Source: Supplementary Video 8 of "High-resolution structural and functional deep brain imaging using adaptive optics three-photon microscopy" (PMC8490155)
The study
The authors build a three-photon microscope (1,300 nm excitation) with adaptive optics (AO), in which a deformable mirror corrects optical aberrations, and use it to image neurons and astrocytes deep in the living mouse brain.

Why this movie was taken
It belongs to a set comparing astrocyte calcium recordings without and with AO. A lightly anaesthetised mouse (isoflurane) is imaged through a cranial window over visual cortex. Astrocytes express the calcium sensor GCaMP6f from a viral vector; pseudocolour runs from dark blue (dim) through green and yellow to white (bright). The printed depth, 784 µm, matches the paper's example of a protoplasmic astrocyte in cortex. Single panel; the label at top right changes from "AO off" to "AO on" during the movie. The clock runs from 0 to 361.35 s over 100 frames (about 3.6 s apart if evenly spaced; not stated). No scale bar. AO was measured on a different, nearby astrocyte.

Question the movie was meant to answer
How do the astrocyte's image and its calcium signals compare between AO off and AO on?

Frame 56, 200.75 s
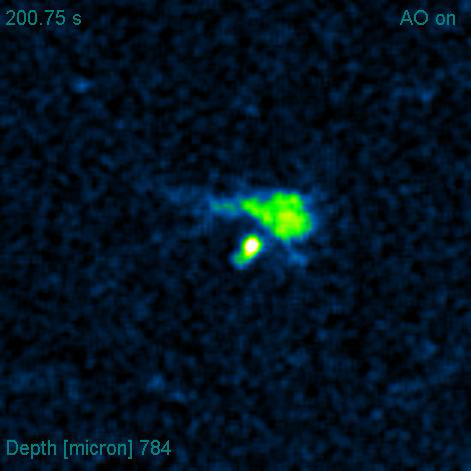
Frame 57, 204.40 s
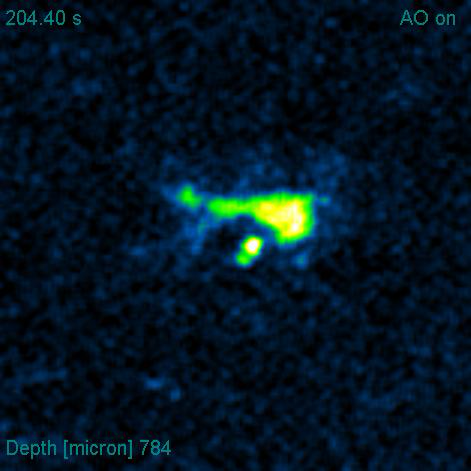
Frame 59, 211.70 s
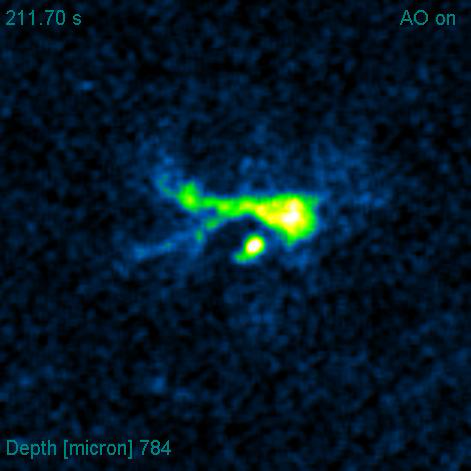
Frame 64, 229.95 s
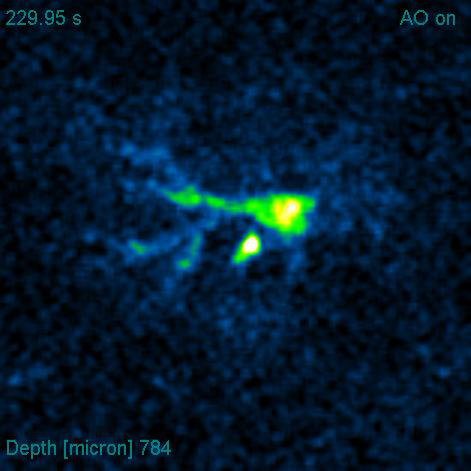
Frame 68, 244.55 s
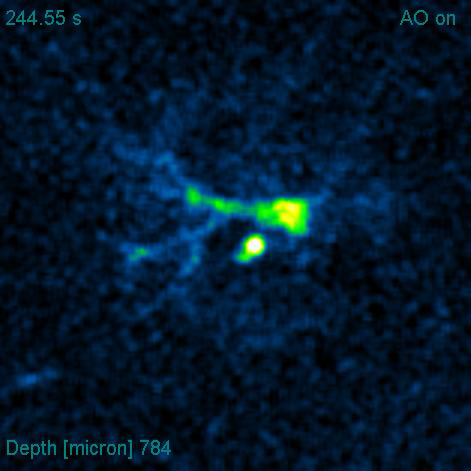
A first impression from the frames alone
Territory-wide rise that runs from soma outward, with the fine mesh arriving last and clearing last. The frames show a bright, filled soma at 200.75-204.40 s. The main branch joins up by 208-212 s, and the mesh fills in at 208-215 s and is still strong at 230-237 s while the soma declines. AO was already on and neighbouring processes did not follow this course, so a calcium rise is the likelier cause (inference). In the awake-hippocampus work cited in the notes, signals more often run from processes to soma and global events vanish under isoflurane. A soma-first global event in a lightly anaesthetised deep-cortex astrocyte is therefore unexpected. A real rise in the leaflets before the soma could still be hidden, because thin mesh crosses the detection threshold later than a thick soma.

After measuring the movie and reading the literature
Calcium signal spreads outward through one astrocyte
In one deep, lightly anaesthetised mouse cortical astrocyte, a calcium-sensor signal rises in the cell body first and reaches the outer mesh about 8 to 13 seconds later, beginning before the label says the microscope's correction is on; other cells do not show this order consistently.

An astrocyte deep in mouse visual cortex brightens as a whole around the moment adaptive optics (AO) is switched on. The first reader suspected calcium running from soma to fine mesh, with the mesh last to arrive and last to clear. For this one event, outward order holds. 'Last to clear' does not, and the order is not general: of three measurable rises in three movies, one is clean (this one), one partial, one against.

Normalised to its own peak, the soma reaches half-rise at frame 55.4, the main branch at 55.7-56.6 going outward, the side branch at 57.3, and mesh and tips at 57.5-58.9. At 3.65 s per frame, mesh lags soma by 8-13 s. A visibility threshold does not explain this: with noise on both curves, all four mesh regions lag the unclipped soma rim at z = -4.5 to -7.5. But mesh is not clearly later than the side branch, dimness itself also predicts lateness, and some rings break the sequence. The data support delay with distance, not a mesh that always comes last.

The soma rise starts in frames 54-55, still labelled AO off. AO did change the picture: a bright spot's rim gained about half, one frame before the label perhaps, and a distant fibre dimmed slightly. A step change cannot produce a graded sequence, but amplitudes across the switch cannot be compared.

The mesh falls nearly to baseline by frames 81-84 while the soma rim stays on a plateau; most peripheral regions then rebound.

Elsewhere, a MOESM12 cell runs outward to about 14 um, but its outer ring rises earlier than its soma. In MOESM11 the surroundings rise before the soma, and in MOESM9 one cell's periphery climbs while its soma falls.

I conclude that this is a whole-cell calcium rise appearing outward in this plane (about 75%). Whether it began in the soma is untested: one slow plane, low sensitivity before the switch, an injected precursor only weakly detected, no inert fill.

The source paper plots the event in Fig 3d and shows the same cell in Supplementary Fig 9a, without discussing spread or pre-switch onset in the passages read. So part of its AO gain in this example is probably a coincident event. PMC11649242 already reports outward surges after soma activation in anaesthetised cortex, preceded by arbor activity. What is left is one unstimulated, deeper example under isoflurane, a state in which PMC11089000 saw no global events in hippocampus.

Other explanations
1. Detection threshold (thin mesh only looks late): unlikely, about 7%. Normalised mesh still lags the soma rim at z -4.5 to -7.5. Against my reading: amplitude also predicts latency (rho -0.61).
2. AO switch or focus change made the order: about 10%. A step cannot give a graded 4-frame sequence and the soma had already risen, but AO did change the field: the bright spot's rim rose from about 37 to 57, first at 48 in frame 55, so the label could be slightly late; the fibre fell from 6.2 +/- 0.3 to 4.5 +/- 0.3; the two puncta did not change clearly. AO surely contributes to amplitude.
3. Soma clipping: rejected as the cause, unclipped rim keeps the order.
4. Sensor nonlinearity (low process calcium crossing GCaMP's range late): untestable, about 10%.
5. Start in processes or endfeet below detection or out of plane, soma as relay: compatible with the best explanation and about as likely as a true somatic start (50%), given PMC11649242 and MOESM12's early outer ring.
6. Light-triggered by AO raising intensity: under 10%, rise precedes the label. The paper warns of astrocyte photoactivation.

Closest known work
Nearest: PMC11649242 (opened; eLife 2024), urethane-anaesthetised mouse somatosensory cortex, GCaMP6f: responses start in the arbor, reach the soma, then a surge runs from soma outward, proximal before distal (R2=0.89). Same: outward phase, cortex, anaesthesia, sensor. Different: sensory-evoked, other anaesthetic, other region, arbor precursor seen. Left as new: one unstimulated example at 784 um under light isoflurane.
PMC11089000 (opened): hippocampus, processes-to-soma; global events absent under isoflurane - our event differs, in another region.
PMC9548438 (opened): 1.5% isoflurane, shallow cortex in 3D; its introduction says somatic activity often expands to the whole territory over tens of seconds; our timing not in passages read.
PMC5524333 (opened): awake global events; no soma-first order in passages read.
PMC387267 (opened): spontaneous events under urethane, somatic traces.
PMC10278990 (abstract only): locomotion signals start distally, then soma.

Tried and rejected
Rejected as causes: visibility threshold, soma clipping, overlapping frame averages, large sample movement (bright-spot centroid steady within about 3-4 px). Withdrawn from my first version: that MOESM12 cleanly repeats the order (its outer ring is earlier), and that distant structures show no change at the switch (fibre falls). Precursor search: no detection, but its injected control was only weakly detected, so absence is not shown. MOESM12 far-left mesh gave no usable latency.

